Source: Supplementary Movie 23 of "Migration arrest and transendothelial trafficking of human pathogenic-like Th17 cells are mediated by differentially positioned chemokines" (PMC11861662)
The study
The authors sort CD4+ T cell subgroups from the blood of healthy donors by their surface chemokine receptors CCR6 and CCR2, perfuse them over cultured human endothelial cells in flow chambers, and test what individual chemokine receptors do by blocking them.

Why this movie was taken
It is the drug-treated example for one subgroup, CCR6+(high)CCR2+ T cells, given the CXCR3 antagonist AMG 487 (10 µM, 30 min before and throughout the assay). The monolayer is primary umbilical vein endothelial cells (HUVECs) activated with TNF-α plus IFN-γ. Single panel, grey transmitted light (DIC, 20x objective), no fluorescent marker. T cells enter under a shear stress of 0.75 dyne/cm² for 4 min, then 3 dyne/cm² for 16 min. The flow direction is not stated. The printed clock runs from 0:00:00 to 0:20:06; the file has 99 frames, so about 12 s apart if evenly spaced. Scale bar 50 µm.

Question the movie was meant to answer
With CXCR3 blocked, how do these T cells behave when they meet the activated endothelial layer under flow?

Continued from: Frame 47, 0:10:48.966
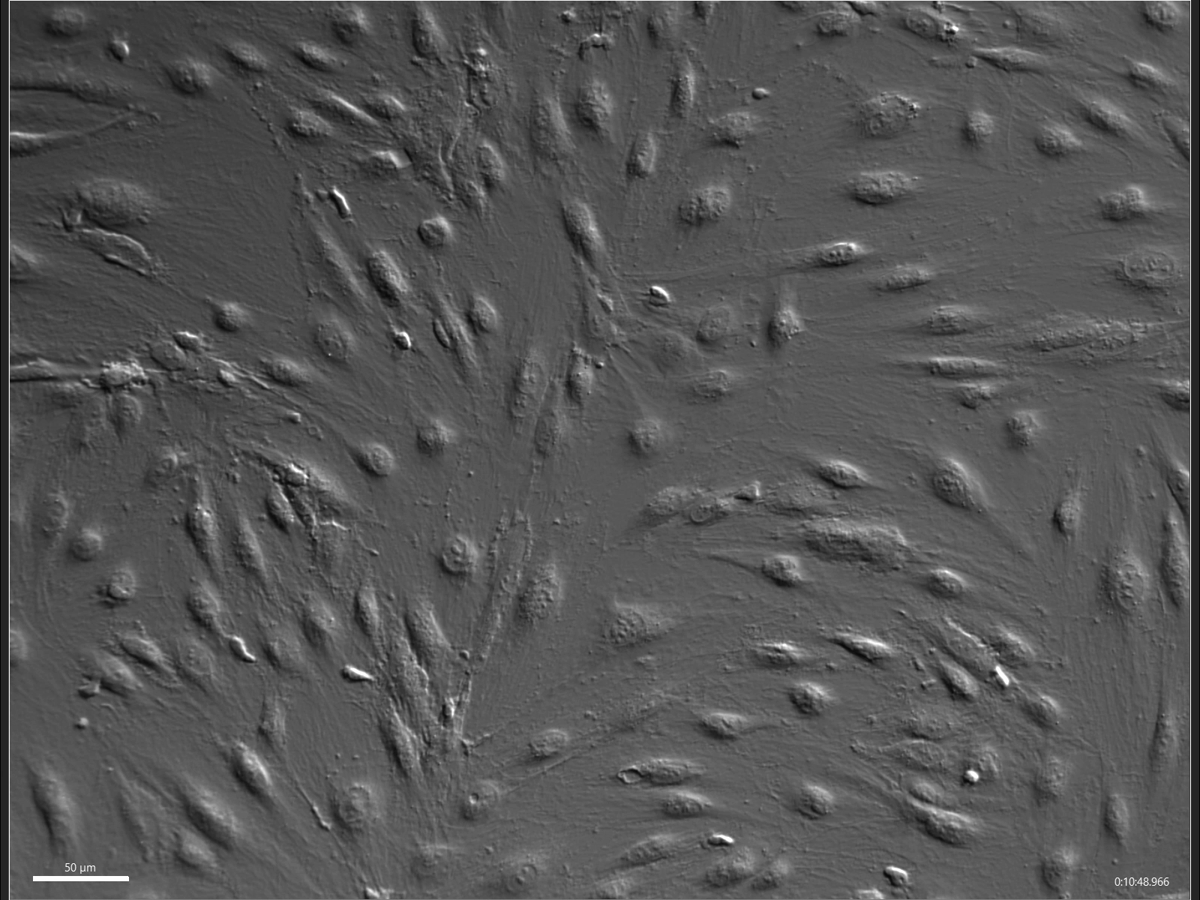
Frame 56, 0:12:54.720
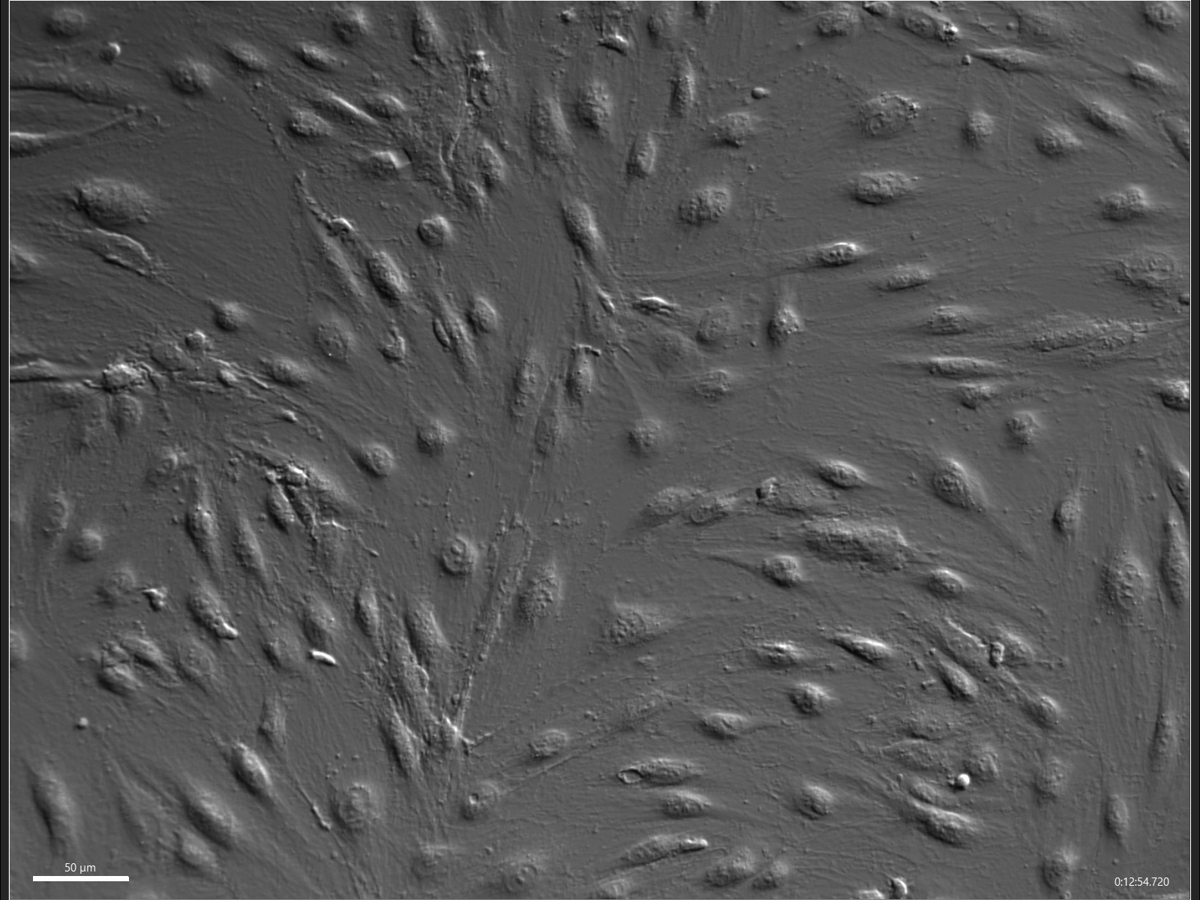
The T cells' main change is now loss of height: several bright crawlers become flat grey bodies, fitting tight spreading or passage beneath the endothelium despite CXCR3 blockade. A compact cell among the upper HUVECs dims from about 11:44 and is a dull outline by 12:54, and another, among the crowded lower-right HUVECs, loses its brightness around 12:13. The cell lodged against the lower-left nuclei stops being a separate body by about 11:17 and shows only as a thin contour crossing one nucleus toward the next. The dull cell at the large upper-left nucleus has moved onto or under its edge, and a rounded cell near the upper-left corner shows a grey body beside a bright crescent. LFA-1–ICAM-1 adhesion and actin-driven protrusion probably press or insert such cells at junctions, with other chemokine receptors supplying the signal.

Others clearly remain motile or apical-looking. One bright elongated cell glides about 20 µm, roughly 10 µm/min; the sinuous cell moves onto a nucleus and dulls; the lower-right round cell stays bright and compact. A dull cell overlapping a left-side nucleus emerges with fresh relief by 12:40. It is probably the left-margin cell I suspected of entry, so that case weakens: it either stayed on top or went only partly or temporarily below.

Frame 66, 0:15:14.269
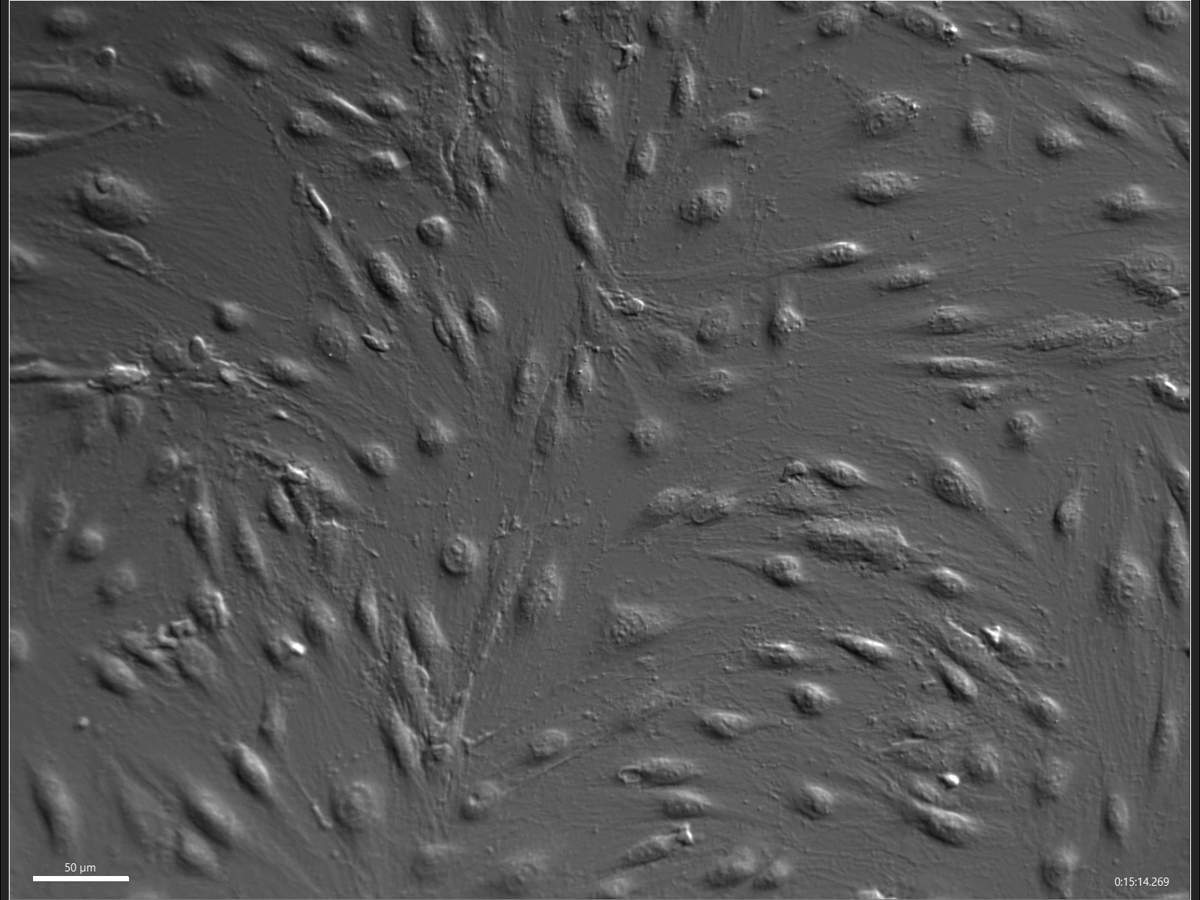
The T cells remain bound and split between surface crawling and a flatter state that may include passage beneath the endothelium, still with CXCR3 blocked. The bright elongated cell at lower left glides about 18 µm, then shortens into a compact body beside a HUVEC nucleus. A nearby irregular cell crawls about 16 µm the other way into a cluster of cells, so movement still looks active rather than flow-driven.

A rounded contour now lies within the outline of the large upper-left HUVEC nucleus. It is the cell that lost its brightness on that nucleus's flank around 8–9 min; it has moved there without regaining relief, which favours a T cell beneath the endothelium, indenting the nucleus, over one spread on top. The thin contour over the lower-left nuclei instead re-emerges at their far side by about 14:46–15:00 as a sharp-edged body, which leaves open whether it slid over or under them.

Near the centre, a bright T cell spreads from about 14:04 into a thin, dark-edged outline. Another cell crawls in from the right margin by 13:22 and flattens against the large upper-right nucleus. The lower-right cell that dimmed at 12:13 regains bright relief around 13:36–14:04, so that dimming was reversible. The round lower-right cell remains bright and compact, shifting only about 6 µm.

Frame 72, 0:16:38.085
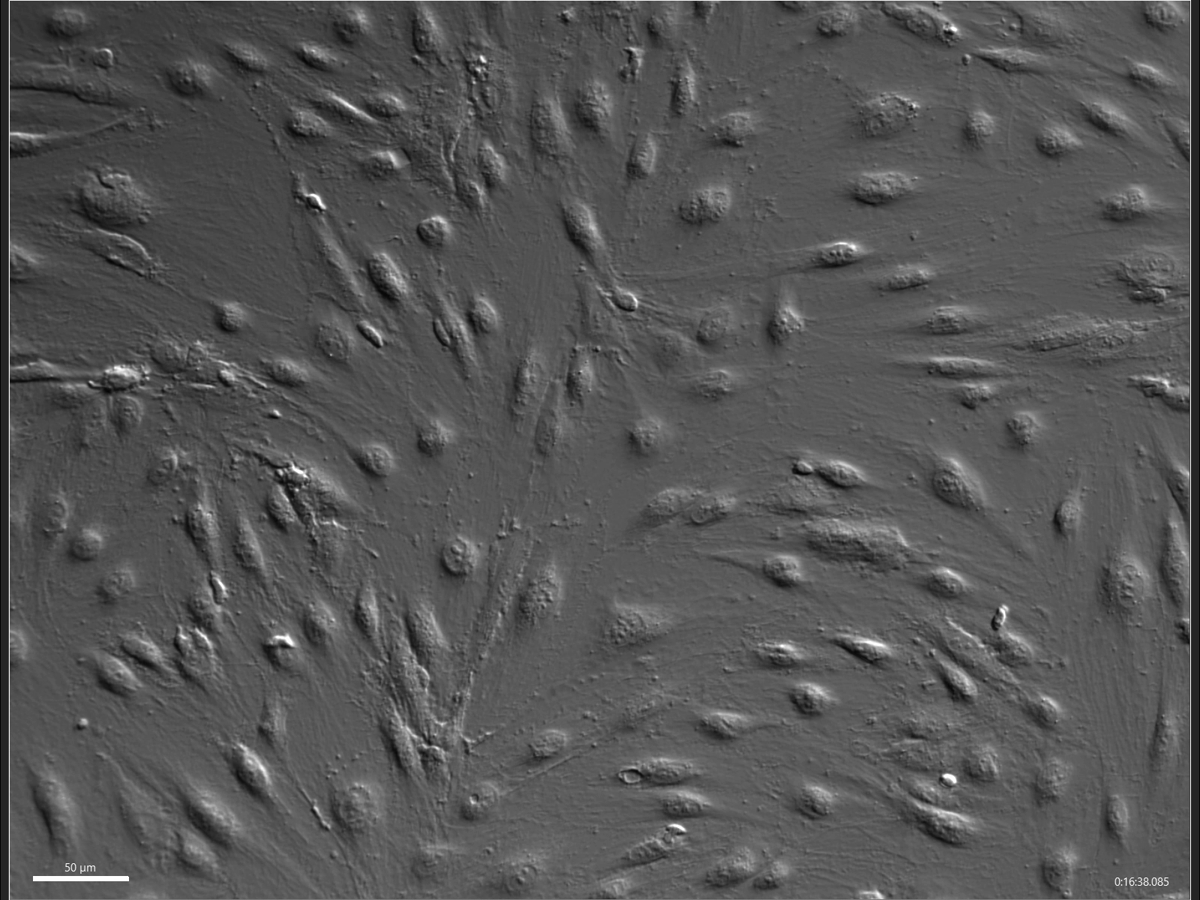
The T cells are mostly reshaping and crawling, and two spread ones pull back into compact bodies, which suggests that flattening is often reversible under CXCR3 blockade. The central cell, a thin, dark-edged outline at 15:14, retracts over the following minute into a small, sharply outlined oval in nearly the same place; this weakens my reading of its spreading as the start of crossing. An irregular cell beside a right-centre HUVEC nucleus also draws in by about 15:56. Protrusion probably collapses while cortical myosin contracts, although DIC cannot prove that either cell lies on top.

A bright cell stretches into a bilobed body and crawls about 10 µm off a lower-right HUVEC nucleus. The left-hand cluster disperses: some bodies lose relief beside a nucleus, where spreading or partial entry remains possible. The rounded contour over the large upper-left nucleus shrinks to a dark arc, so that cell has moved or flattened further. The round lower-right cell barely changes. Firm adhesion at 3 dyne/cm² therefore persists.

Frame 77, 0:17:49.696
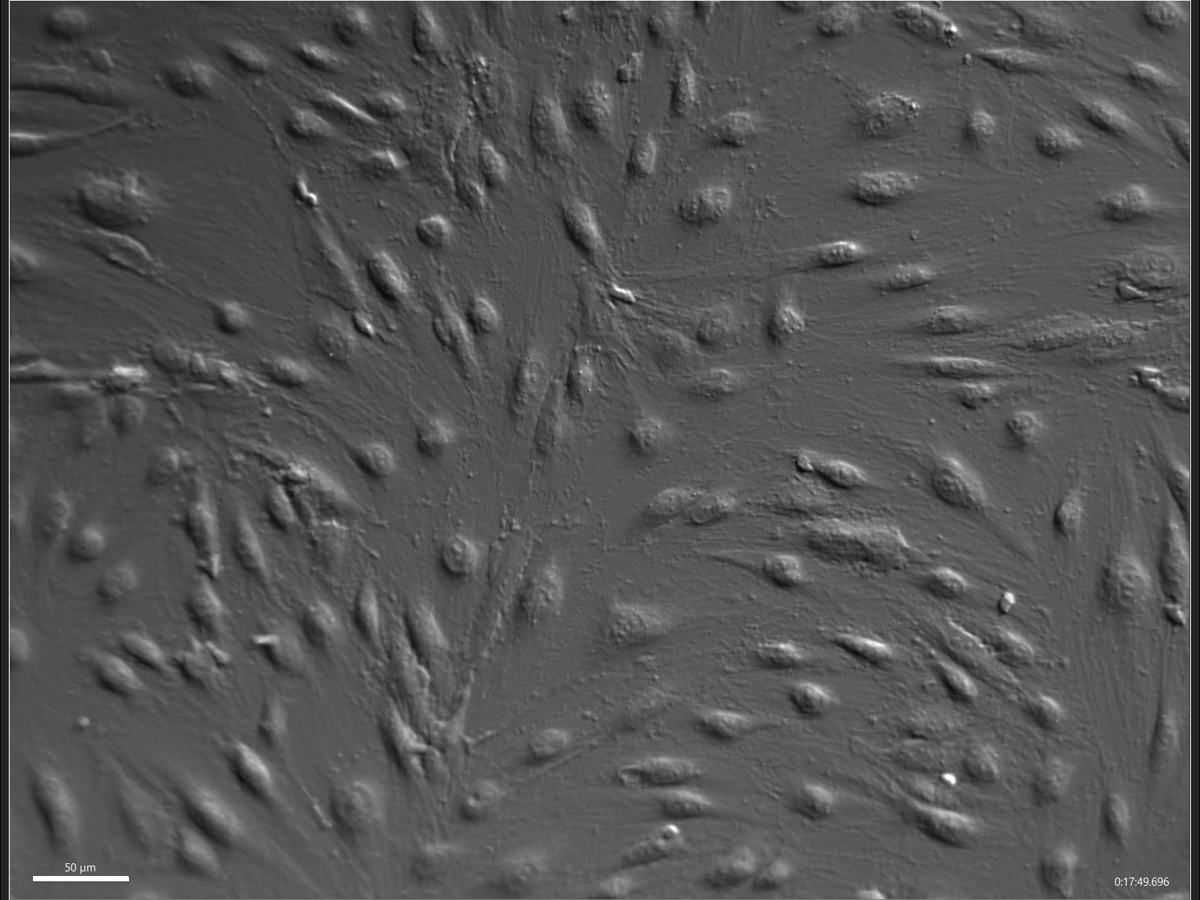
The T cells are still bound and cycling between stretched and compact shapes, which fits sustained integrin turnover and actin-driven crawling at 3 dyne/cm² without CXCR3 input. The central cell that had pulled into an oval stretches again by about 17:35 and shifts roughly 5 µm, so its retraction was a pause. A left-hand cell creeps about 10–12 µm along an elongated HUVEC toward its nucleus, narrowing to a wedge. The bright cell on a lower-left nucleus slides partly off and becomes a thin bar, while the bilobed cell moves another 8 µm or so and shortens. The round lower-right cell hardly changes.

Two cells look more like crossing. Near the upper-left corner, the rounded cell has lost its bright crescent by 17:35 and becomes a pale, flat outline while the neighbouring nucleus keeps its contrast. In similar HUVEC assays, phase-bright lymphocytes are scored as on top and phase-dark, reshaped ones as beneath [PMC5502317], so this cell has probably crossed, though tight spreading is not excluded. The dark arc over the large upper-left nucleus shifts toward the nucleus's other end as a folded contour, so that dull cell is still travelling with the nucleus.

Both changes are clear before the left side defocuses at 17:49, where further dimming could not count.

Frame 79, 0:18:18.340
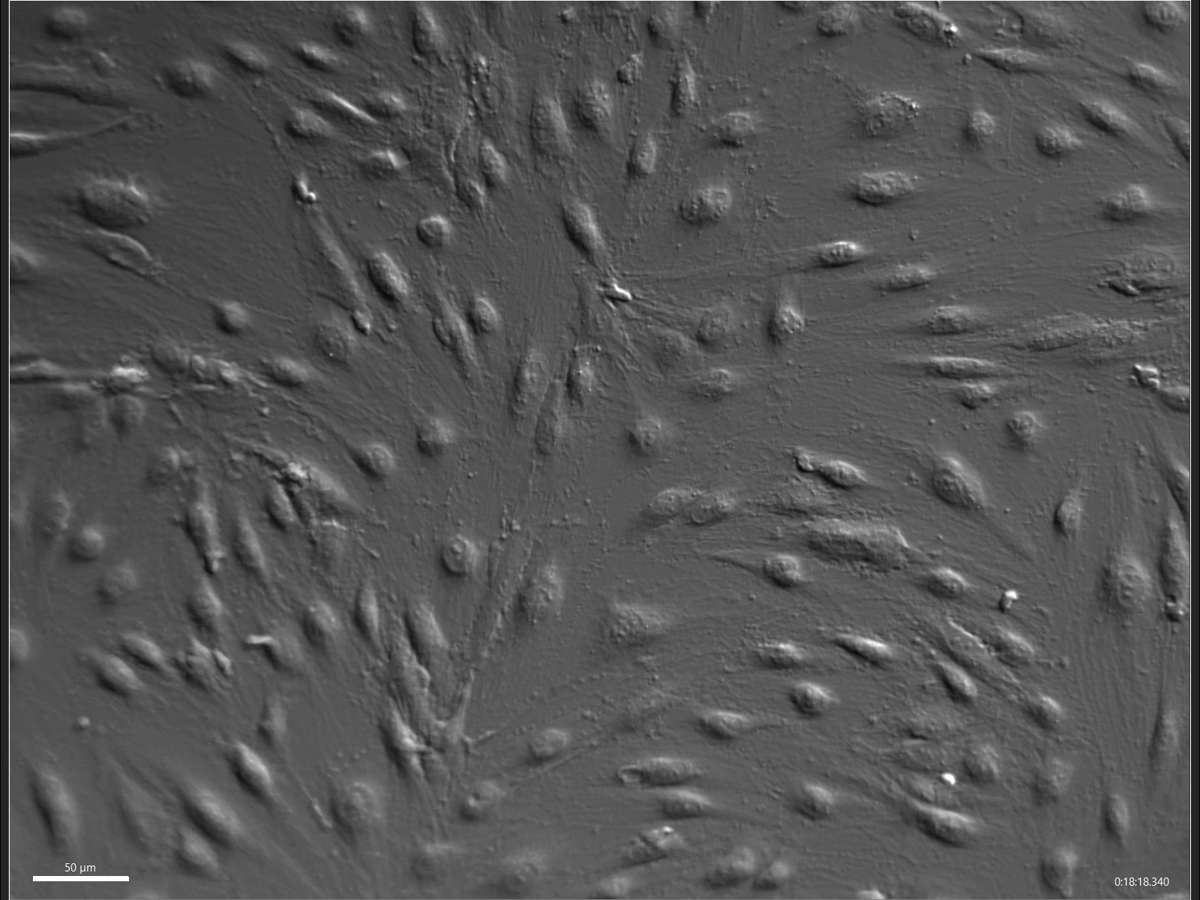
Over these 28 s the T cells mostly hold their ground and change shape, as expected of crawlers that keep extending and retracting protrusions while integrins anchor them at 3 dyne/cm² without CXCR3 input. The T cell near the right margin draws its irregular, stretched body into a compact one, probably through cortical myosin contraction. The formerly bilobed cell at lower right puts out a small side process, while the central cell becomes forked and shifts only 2–3 µm. The bar-shaped cell at lower left bends against the edge of its HUVEC nucleus without clearly advancing.

A T cell on a nucleus near the lower edge loses its bright, rounded relief and becomes a broader patch, most likely flattening against the surface; entry remains unproven. The round lower-right cell is unchanged. I see no convincing new arrival, detachment or completed crossing. Left-side outlines sharpen at 18:04 and soften again, so focus accounts for that apparent change.

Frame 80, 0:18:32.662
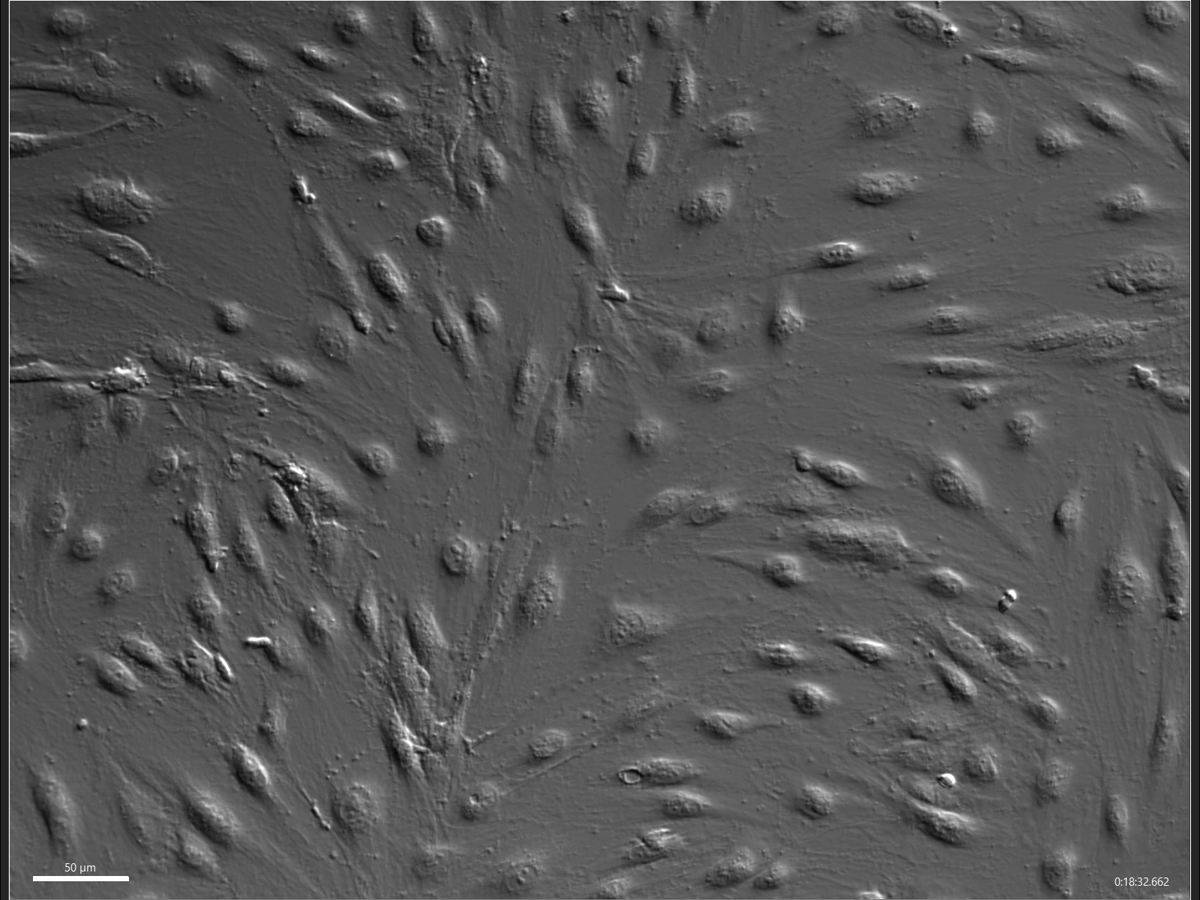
Over these 14 s most T cells barely move, and their clearest activity is small shape changes while they stay bound at 3 dyne/cm² with CXCR3 blocked. The central T cell draws its forked outline into a more compact body in almost the same place, and the formerly bilobed cell at lower right keeps a lobed form, shifting at most 1–2 µm. This fits brief protrusion and retraction by actin and myosin around a persistent integrin-held contact. The round lower-right cell again stays put.

The left side looks much changed mainly because focus has returned, with HUVEC nucleoli sharpening along with the T cells. One real change stands out: beside one lower-left nucleus, two members of the earlier cluster, still short lobes at the last sharp view (18:04), are now stretched into narrow, bright-edged bars. Their loss of relief around 16:38 occurred in good focus, so it was probably genuine but reversible flattening, which weakens the case for their entry. The pale outline near the upper-left corner, by contrast, stays flat now that focus is back. The bar-shaped cell nearby the lower-left nucleus remains bright. I see no clear arrival or detachment.

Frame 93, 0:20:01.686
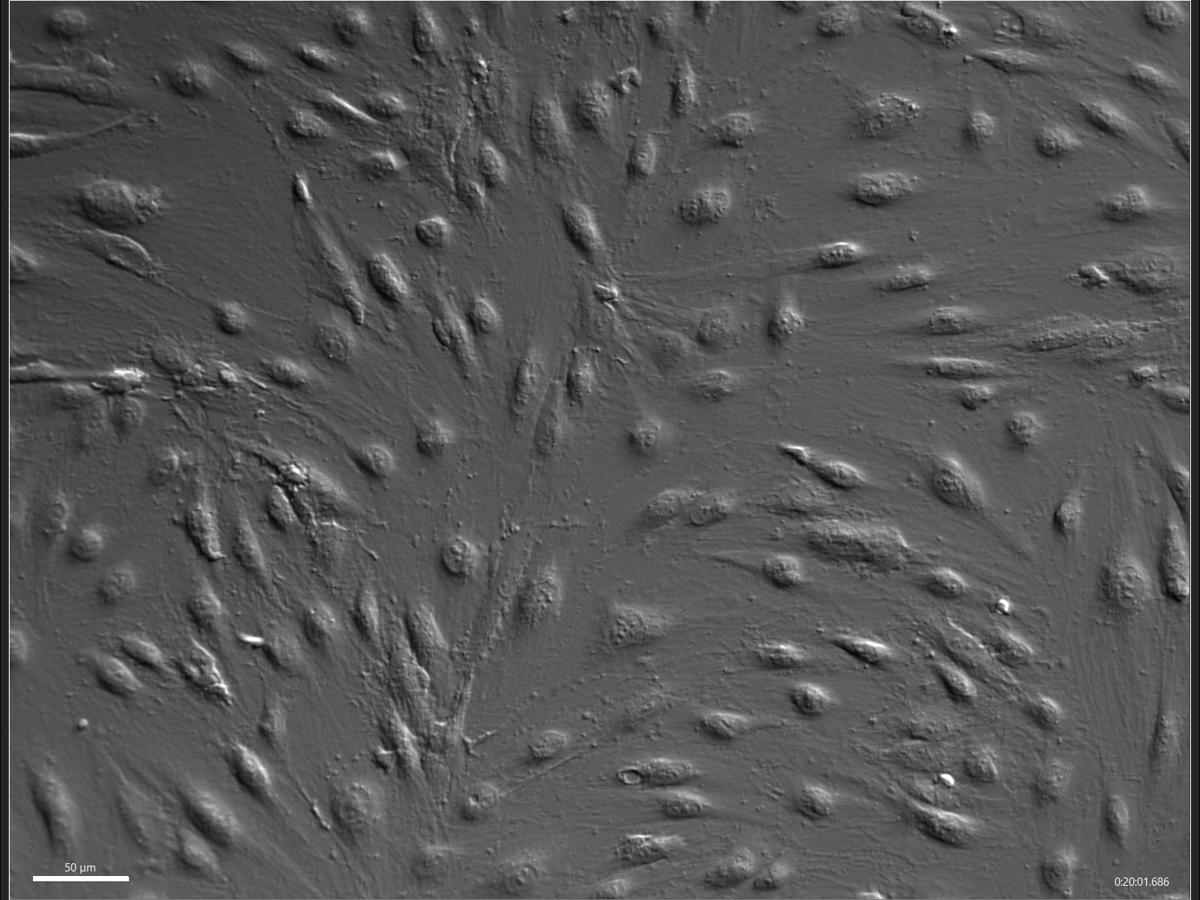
The T cells are still crawling and reshaping near the end of the assay, and several have lost more height while holding at 3 dyne/cm² with CXCR3 blocked. Two narrow bodies on the lower-left nucleus have merged into a low, wavy, bright-edged outline by 19:29, the cell at the tip of an elongated left-hand HUVEC sinks into the end of its nucleus, and the right-margin cell becomes a grey patch by 19:57. Neighbouring HUVEC nucleoli stay sharp, so defocus explains little of this; tight spreading or partial entry beneath the endothelium could. The pale outline near the upper-left corner stays flat and puts out thin processes, and the dull cell at the large upper-left nucleus now lies at the nucleus's other end, still without bright relief. These two remain the best candidates for crossing.

Others remain prominent. The formerly bilobed cell contracts into a compact bright body, a cell beside a right-centre nucleus stretches into a pointed wedge about 5 µm on, and the lower-right round cell stays put. The cell that crawled in from the right margin and flattened against the large upper-right nucleus has moved out beside it and brightened, so its flattening was reversible.

Little changes over the last four seconds, as expected for crawling at µm/min.

